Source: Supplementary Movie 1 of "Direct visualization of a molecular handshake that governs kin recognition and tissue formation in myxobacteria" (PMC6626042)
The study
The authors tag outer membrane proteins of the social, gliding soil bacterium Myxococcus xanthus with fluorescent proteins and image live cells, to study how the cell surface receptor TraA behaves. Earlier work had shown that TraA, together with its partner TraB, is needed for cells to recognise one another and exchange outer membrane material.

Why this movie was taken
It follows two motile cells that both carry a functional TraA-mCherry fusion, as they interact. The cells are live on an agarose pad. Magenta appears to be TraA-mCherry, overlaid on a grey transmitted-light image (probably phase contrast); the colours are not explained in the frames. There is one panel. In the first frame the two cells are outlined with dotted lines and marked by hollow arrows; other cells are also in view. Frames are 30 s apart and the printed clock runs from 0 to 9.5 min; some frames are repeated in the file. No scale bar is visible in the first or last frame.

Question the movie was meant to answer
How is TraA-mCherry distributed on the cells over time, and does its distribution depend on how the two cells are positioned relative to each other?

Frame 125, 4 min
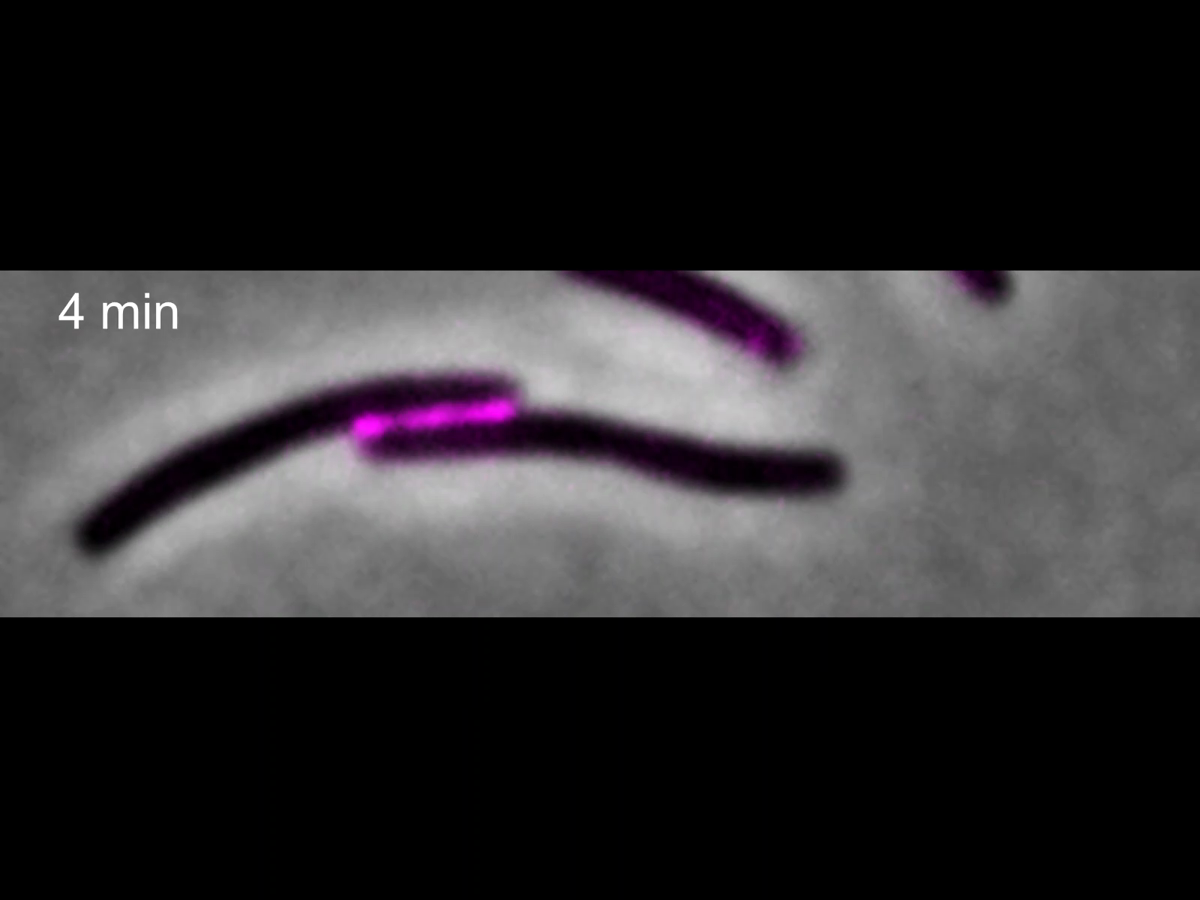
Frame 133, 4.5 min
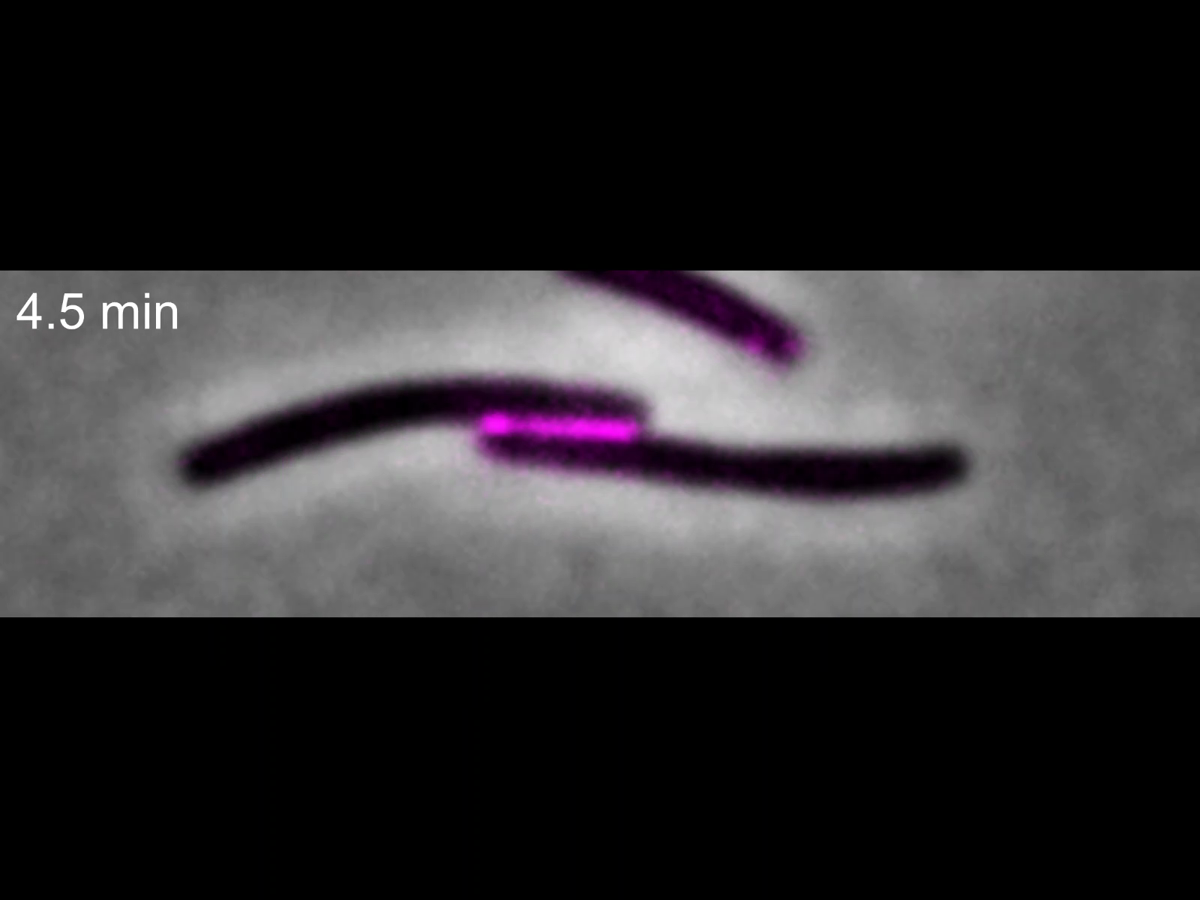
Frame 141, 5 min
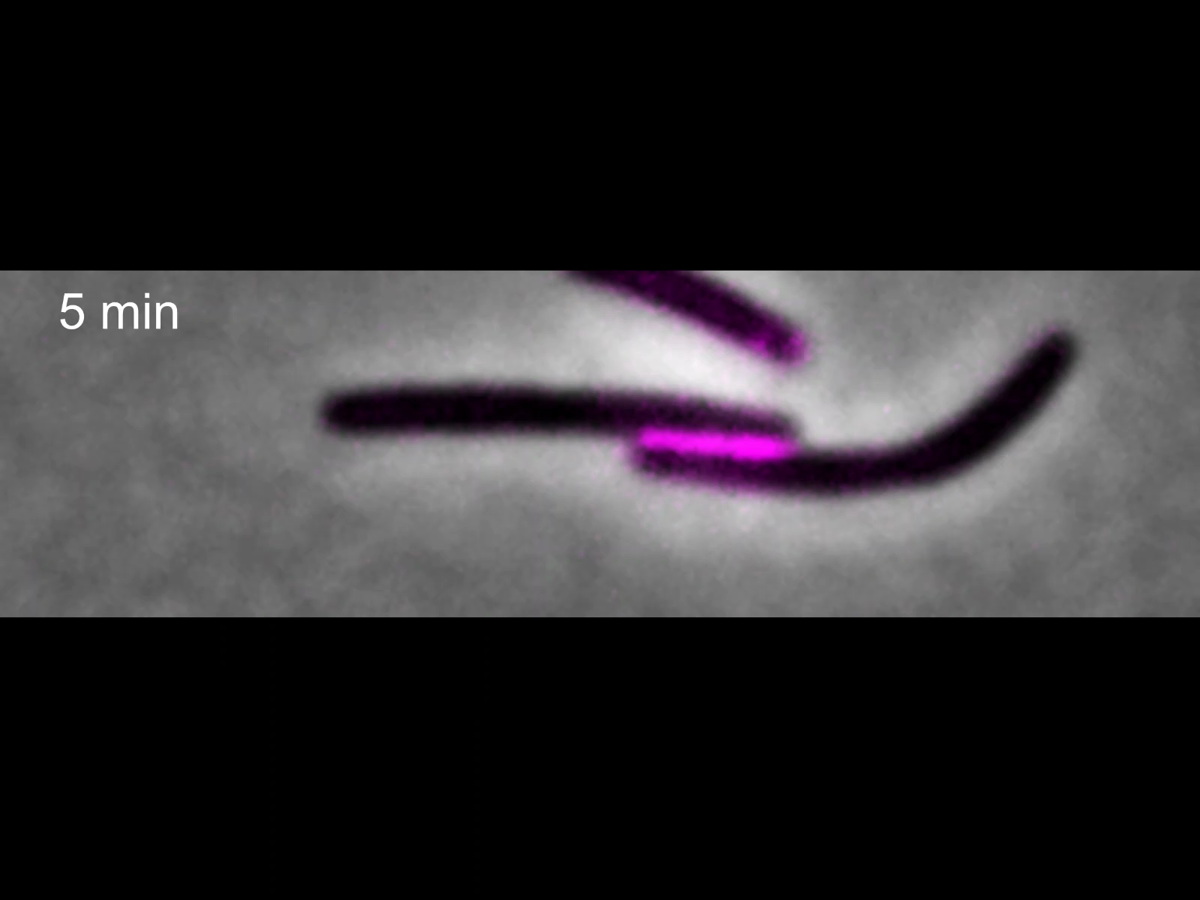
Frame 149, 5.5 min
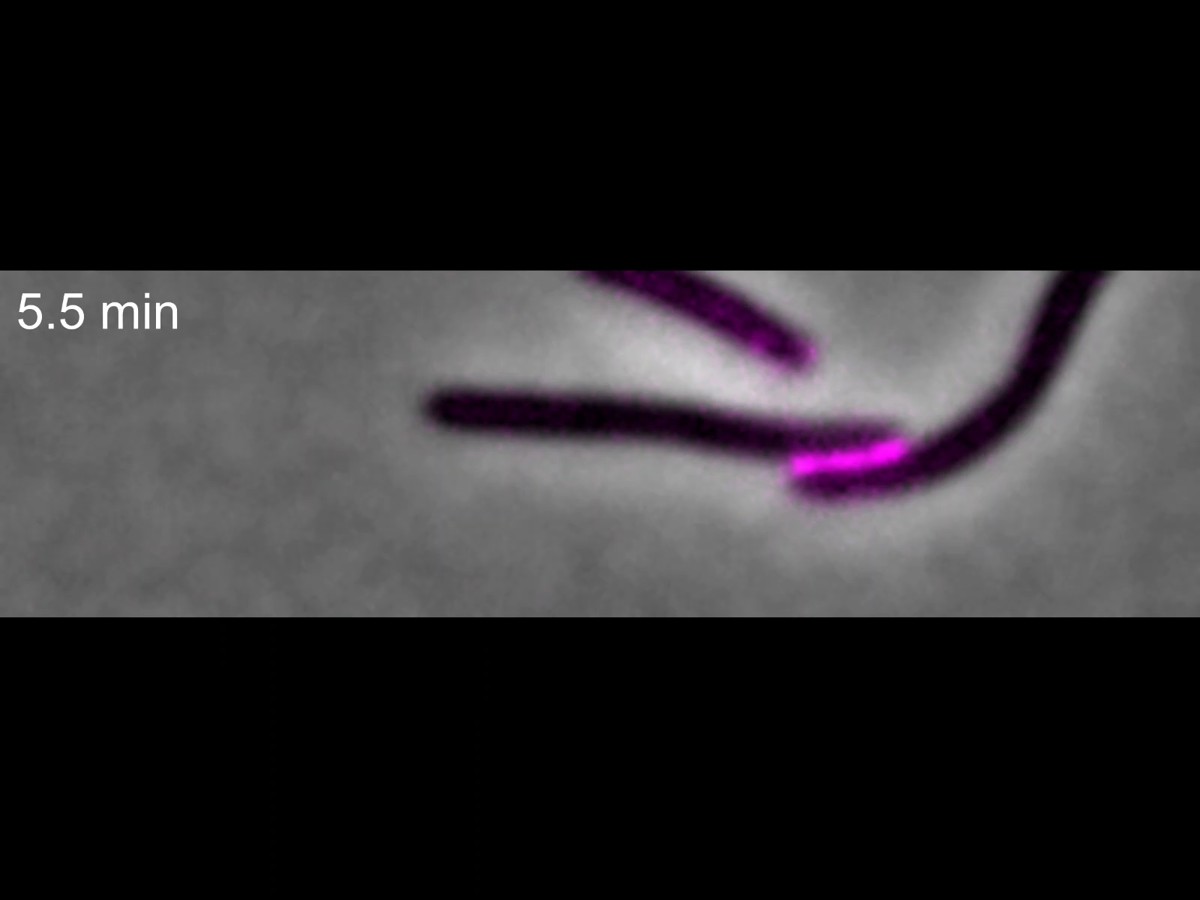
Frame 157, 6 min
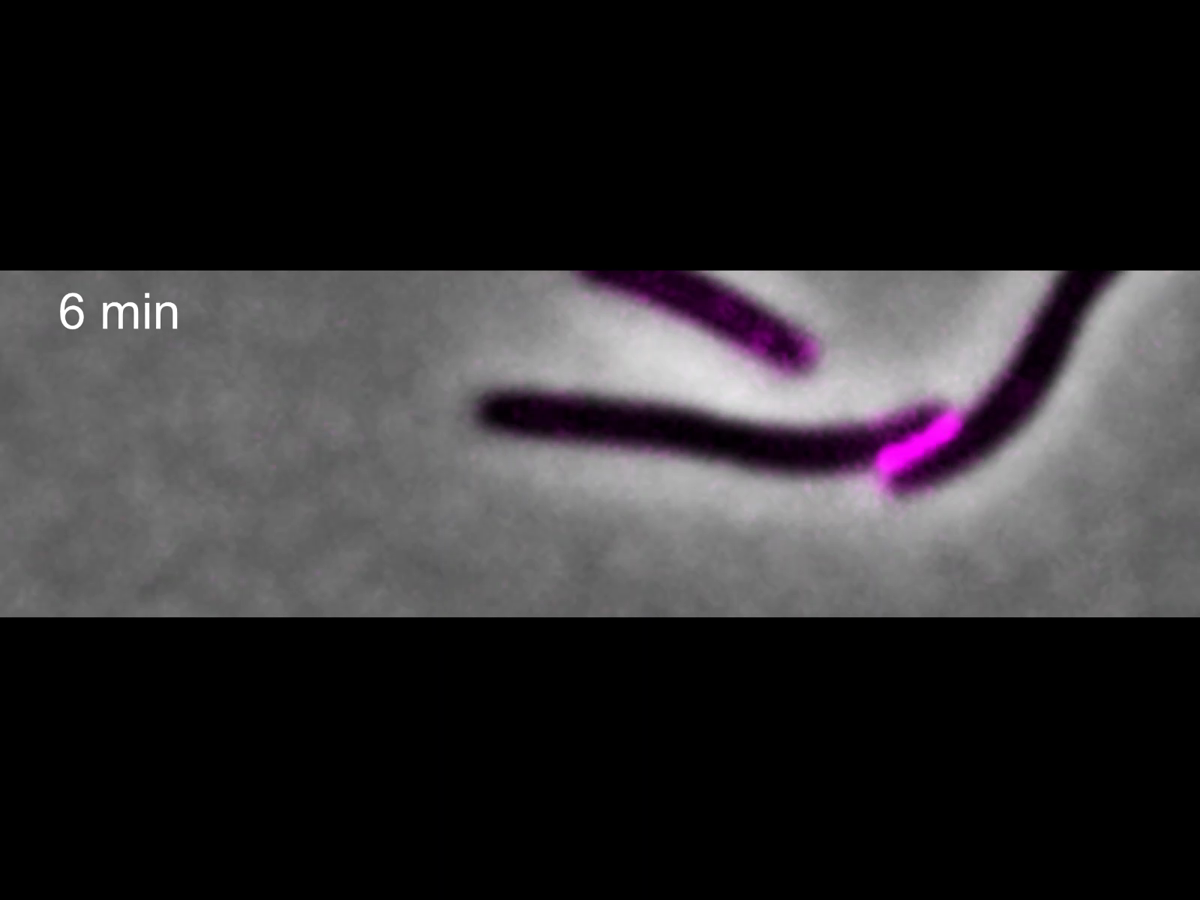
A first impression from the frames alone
The coupled motion can be read as a tug-of-war won first by one cell, then by the other. Seen: the pursuer and partner slide in opposite directions at 3-4 min. Both then travel in the partner's direction (4-6 min) and next both in the pursuer's direction (6.5-8 min). When the junction breaks at 8.5 min, each moves off in the direction it had before coupling. Inference: if adhesion can tow a cell backwards, two spontaneous reversals explain nearly everything (partner at about 2-2.5 min, pursuer at about 8.5-9 min). Without towing, the pursuer needs extra reversals near 4 and 6 min and the partner near 6.5 and 8 min, several of them closely coordinated. The notes judged towing one interval at a time; the count of direction changes and the directions at rupture are additional, though indirect, support. A receptor junction that decides which cell's motor prevails would give TraA adhesion a mechanical role. Against it: the losing cell shows no obvious resistance, and matched motion also occurs without contact at 9.5 min.

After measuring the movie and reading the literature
Stuck bacteria travel together; tug-of-war is unproven
In one pair of gliding bacteria joined by a receptor patch, the two cells travel together first one way and then the other, but as fast as when alone, so one dragging the other backwards is possible but was not shown.

What is missing comes first. No polarity marker, motile ΔtraA pair or replicate exists in the files, and the one available test, a motor-dead partner, did not show sustained towing (0 of 1).

The choreography is real, in one pair with two coupled runs. Two pilus-less gliders carrying TraA-mCherry pass each other, travel right together (4-6 min), then left together (6.5-8 min), then part, A to the right (+108 px) and B still left (-58 px). Drift and frame repeats do not explain it. The overlap holds near 155 px for a minute and then slips; at 6-6.5 min B turns first, slides until only poles touch, and A follows. These details suit towing.

The inference is weaker. A cell hauling a partner whose motors oppose it should slow. Peak coupled steps, 151-157 px per 30 s, match free peaks of 149 and 162, though free speed varies (27-162), so a modest load could be hidden. Trapped gliding motors stall but do not run backwards under excess load. Nothing explains why the winner changes at 6 min. B is decelerating at rupture, A is touching a third cell, and both cells match speed after separating. Against my reading, independent motors require about three direction changes per cell in seven minutes, more than the usual 8 min period suggests.

In Movie 2 the donor is genetically nonmotile, and TraA foci are visible at the contact in Fig. 5a. The motile partner shifts it 36 px around its own reversal, then glides 224 px along it while its far tip stays within 7 px. Just before release it is displaced 9 px, and both its ends spring back 16 and 10 px afterwards. Seen: two small displacements in one pair. Inferred: a weak, perhaps elastic pull. Whether TraA carries it is untested; two ΔtraAB donors in Supplementary Fig. 8 show no obvious shift, but only at montage resolution. The donor may also be stuck to the pad, so towing is limited, not excluded.

The paper uses these series for focus formation and cargo transfer and only speculates that sliding stresses membranes. The nearest paper opened, PMC8651087, models TraA adhesion against motor force and assigns collective behaviour to reversal suppression. I found no report of one pair switching direction while coupled.

Verdict: observation confirmed; cause undetermined; reversals favoured; towing with a disengaged loser about one in six for this pair. Polarity markers and motile ΔtraA pairs, imaged faster, would decide.

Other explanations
1. Towing / tug-of-war through the TraA junction (about 20%). For: needs only two reversals; the 'against' list above. Against: no slowing at peak; no cause for the winner to change at 6 min; a motor-dead partner is not towed (0 of 1); motors resist back-driving. It needs the loser's motors disengaged. Untested: polarity markers.

2. Mixed: a brief pull at handover, with strain helping the follower reverse (about 10%). For: small pulls in Movie 2. Against: polarity was not read; mechanosensitive reversal known here only from an abstract (PMC10803039).

3. Shared track, or obstruction of A off-frame at 5.5-7 min (about 5%). For: A's far pole leaves the frame; third-cell contact at 7.5 min. Against: B turns first.

4. Type IV pili: excluded in Movie 1, since DW2277 is built on ΔpilA DK10410.

5. Drift, splicing or identity swap: rejected.

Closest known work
Nearest: PMC8651087 (opened). Same: TraAB adhesion between gliding cells, modelled head-to-tail and laterally, including adhesion stronger than the motors. Differs: it concludes adhesion alone does not make circular aggregates and that contact suppresses reversals. Left as new: the two-way coupled run of one isolated pair and the small donor displacements in Movie 2; not described in the passages I read.

PMC4014417 (opened): motors stall without running backwards; beads and collisions, not adhesion.
PMC3721248 (opened): OM tubes link cells moving apart; no towing in passages read.
PMC12045341 (opened): sliding pulls TraAB complexes; force acts on membranes, not on travel direction.
PMC3459850 (opened): side-to-side contact makes one cell reverse; period about 8 min; the main rival.
PMC3325183 (opened): TraAB over-expression increases adhesion.
PMC10803039 (not opened; abstract): mechanosensitive reversal model.

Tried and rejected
Drift, repeated frames, identity swap and pili were rejected as causes. Rupture direction: B's net step agrees with the reader (-58 px) but is one decelerating 30 s step, so little weight. Up to 908 saturated magenta pixels at 6 min. Movie 2: the automatic green threshold merged noise and was discarded; the phase far tip was used, with background shift ≤0.6 px per step in the two lower strips; the upper strip gave shifts up to 25 px because it includes the moving halo and was ignored. Re-check of the Movie 2 release: donor ends at 405 and 848 at 765 s, 421 and 858 at 810 s, so both ends spring back (16 and 10 px); held frames repeat exactly, so codec jitter is not the cause. At 720 s the stricter threshold puts the far end at 857. This is one event. Against reading it as force alone: the donor also creeps about 8 px right in 0-270 s, partly before contact, so it is not perfectly still by itself.

